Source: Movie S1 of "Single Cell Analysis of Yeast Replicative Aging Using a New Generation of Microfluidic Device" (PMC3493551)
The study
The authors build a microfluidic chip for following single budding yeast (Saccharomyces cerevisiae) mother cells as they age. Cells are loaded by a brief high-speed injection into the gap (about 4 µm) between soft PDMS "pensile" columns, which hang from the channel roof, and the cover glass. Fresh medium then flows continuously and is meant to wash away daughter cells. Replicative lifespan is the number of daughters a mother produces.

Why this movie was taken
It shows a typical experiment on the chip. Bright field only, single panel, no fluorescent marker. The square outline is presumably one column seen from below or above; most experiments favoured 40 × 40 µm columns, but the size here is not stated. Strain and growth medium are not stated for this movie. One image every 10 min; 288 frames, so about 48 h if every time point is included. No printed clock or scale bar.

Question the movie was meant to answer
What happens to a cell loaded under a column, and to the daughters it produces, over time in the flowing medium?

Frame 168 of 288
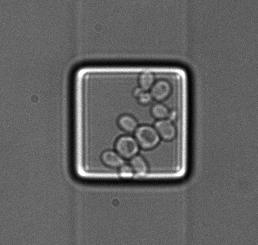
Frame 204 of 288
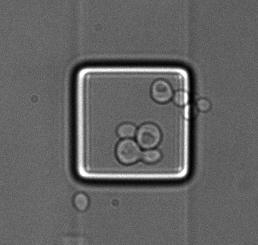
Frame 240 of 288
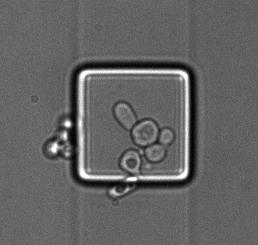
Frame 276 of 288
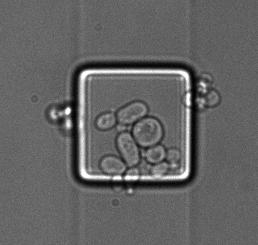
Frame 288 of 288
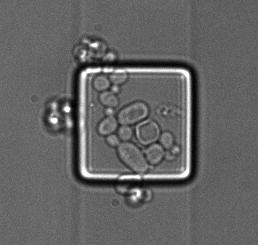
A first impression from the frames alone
Related cells under one column die with different remnants: a dense, dark-cored teardrop and an empty-looking polygonal shell. Frames: by 222 the original mother is a strongly shrunken body with a bright rim and dark core, joined to a bud containing dark beads. By 279 the second mother is a less shrunken, sharp-cornered shell with a thin bright rim and a pale interior, and granular material lies beyond her. Both remnants keep these looks for hours or until the end of the movie. Inference: the first may have lost water but kept condensed contents, while the second burst and emptied. Death attached to a bud versus death while apparently unbudded may matter. Established: ageing yeast can follow more than one terminal route, but two cells cannot show that remnant type reports the route.

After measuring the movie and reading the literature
Two old yeast cells leave different corpses
Two related old yeast mothers trapped side by side each collapsed between two consecutive pictures, one into a dark-centred body and the other into a pale, angular shell with grainy material appearing nearby, but two cells cannot show that the difference reflects how they aged.

No dye, z-stack or second movie exists here, so the cause of death and the emptying of either cell are untested. What can be seen is that the two trapped mothers die abruptly (2 of 2) and leave corpses that look different, one of each kind.

The original mother (M1) is intact at frame 216 and collapsed at 217. The second (M2), probably an early daughter of the first (lineage by eye), is intact at 278 and collapsed at 279. M1's remnant has a core darker than background in 41 of 41 frames; M2's stays close to background in 10 of 10, with no overlap, even in 14 M1 frames matched for focus. Focus does affect the reading: M1's core is weakest in the softest frame, and dark spots of intermediate depth occur in both cells alive. A difference in corpse height or refractive index is therefore still possible. M1's dead bud has the same dark core once clear of the column edge, but it is not independent of her.

Several parts of the first description change. By outer outline, M1 shrinks 30% and M2 28%; the inner outline gives 39% and 26%, while M1's unstretched frame gives 20%, so a difference in shrinkage is not secure. The teardrop predates death, when the bud swings over the column edge. M2 was facetted among neighbours hours earlier, although her sharp corners came with collapse. M1's bud collapsed two frames after her.

Did M2 burst? A grainy patch appears in the frame of collapse and stays, and her footprint had been growing with no visible bud. That fits rupture. Yet the patch was never seen leaving her, neighbours moved too, and the same spot was briefly textured at frame 260. Rupture is about as likely as not.

The link to ageing routes is weak. Published modes differ in late-bud shape, but both mothers made elongated late buds (M2 measured at 1.5-1.9; M1 by eye). Budded versus unbudded death cannot be tested with one cell of each.

The source paper counts daughters until death. All main figures and the first pages or more of Figs S1-S3 were viewed; none shows a corpse. DetecDiv already uses an abrupt one-frame contrast change to score death, flattening is used elsewhere, and a transparent, possibly dead cell has been noted. What remains new is an anecdotal contrast between two remnants.

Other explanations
(a) Optics or geometry (height or thickness in the gap, refractive index). For: single-plane brightfield; focus reverses the look of the living cell in frames 1-8 and modulates M1's core; M1 lay near the column edge. Against: no overlap in 14 focus-matched frames; M1's bud looks the same clear of the edge at 262. Matching controls global focus, not the corpse's own height. About 0.25.
(b) Remnant reports the ageing route (tubular versus round late buds). Against: late buds of both mothers are elongated (2 of 2); M2's measure 1.72 at frame 240, and 1.52 at 260 rising to 1.89 at 274, M1's by eye only. About 0.05.
(c) Budded versus unbudded death decides the remnant. For: M1 died with a bud attached; M2's last visible bud had turned and was itself budding by 266. Against: one cell per class, and M1's bud collapsed later than she did. Untestable. About 0.1.
(d) The patch is unrelated debris. For: drifting clusters are common, a bright dot also appears at 279, SD had risen to 9.0 at 260. Against: appears in the same frame as M2's collapse and stays put. About 0.4 for the patch alone.
Remaining 0.05: other.

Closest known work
Nearest: PMC9444243 (DetecDiv; opened, passages read) scores death as an unambiguous, very abrupt (within one frame), strong change in contrast and appearance. Same: the one-frame collapse, here in 2 of 2 mothers. Differs: one 'dead' class, remnants not subdivided in the passages read. Left as new: only the contrast between two remnant looks in two cells, with a grainy patch beside one.
PMC11657196 (opened, passages): cells become flattened upon death; no remnant types.
PMC7968698 (opened, passages): a 'transparent cell that could be a senescent cell or dead cell', similar to the pale shell; not followed.
PMC11476777 (opened, passages): two ageing modes with tubular or spherical late buds; bears on rival (b), no corpse types in the passages read.
PMC2806038 (opened, passages): apoptotic markers in old mothers, with a propidium-iodide-excluding example; stains, not these remnants.
PMC4140606 (opened, passages): review naming apoptosis and necrosis in yeast.
PMC12955095 (opened, passages): many ageing trajectories; no remnant types in the passages read.

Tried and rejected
Threshold flood-fill area failed for M1 (leaked into background); a smoothed dark-ring outline with overlay check replaced it. The inner outline is unreliable because rim optics change at death. Segmentation of M1's last bud and of a young control bud failed, so no aspect ratio is given for either and the M2 values lack a young-bud control. The column-edge focus proxy and the fixed-dust proxy (-15.0 at frame 252) did not flag soft frame 252; the neighbouring-outline proxy did (-28.9 against a median of -40.4) and was used for matching, although it depends on which cells are present. Material expelled at M1's death: only a faint bead near (148,163), visible from 219 once overlying cells had gone, origin unknown. Frame differences were dominated by cell movement. Ten literature searches found no paper sorting corpses of aged mothers into these forms; several well-known ageing-mode papers did not come up, so absence is not established.

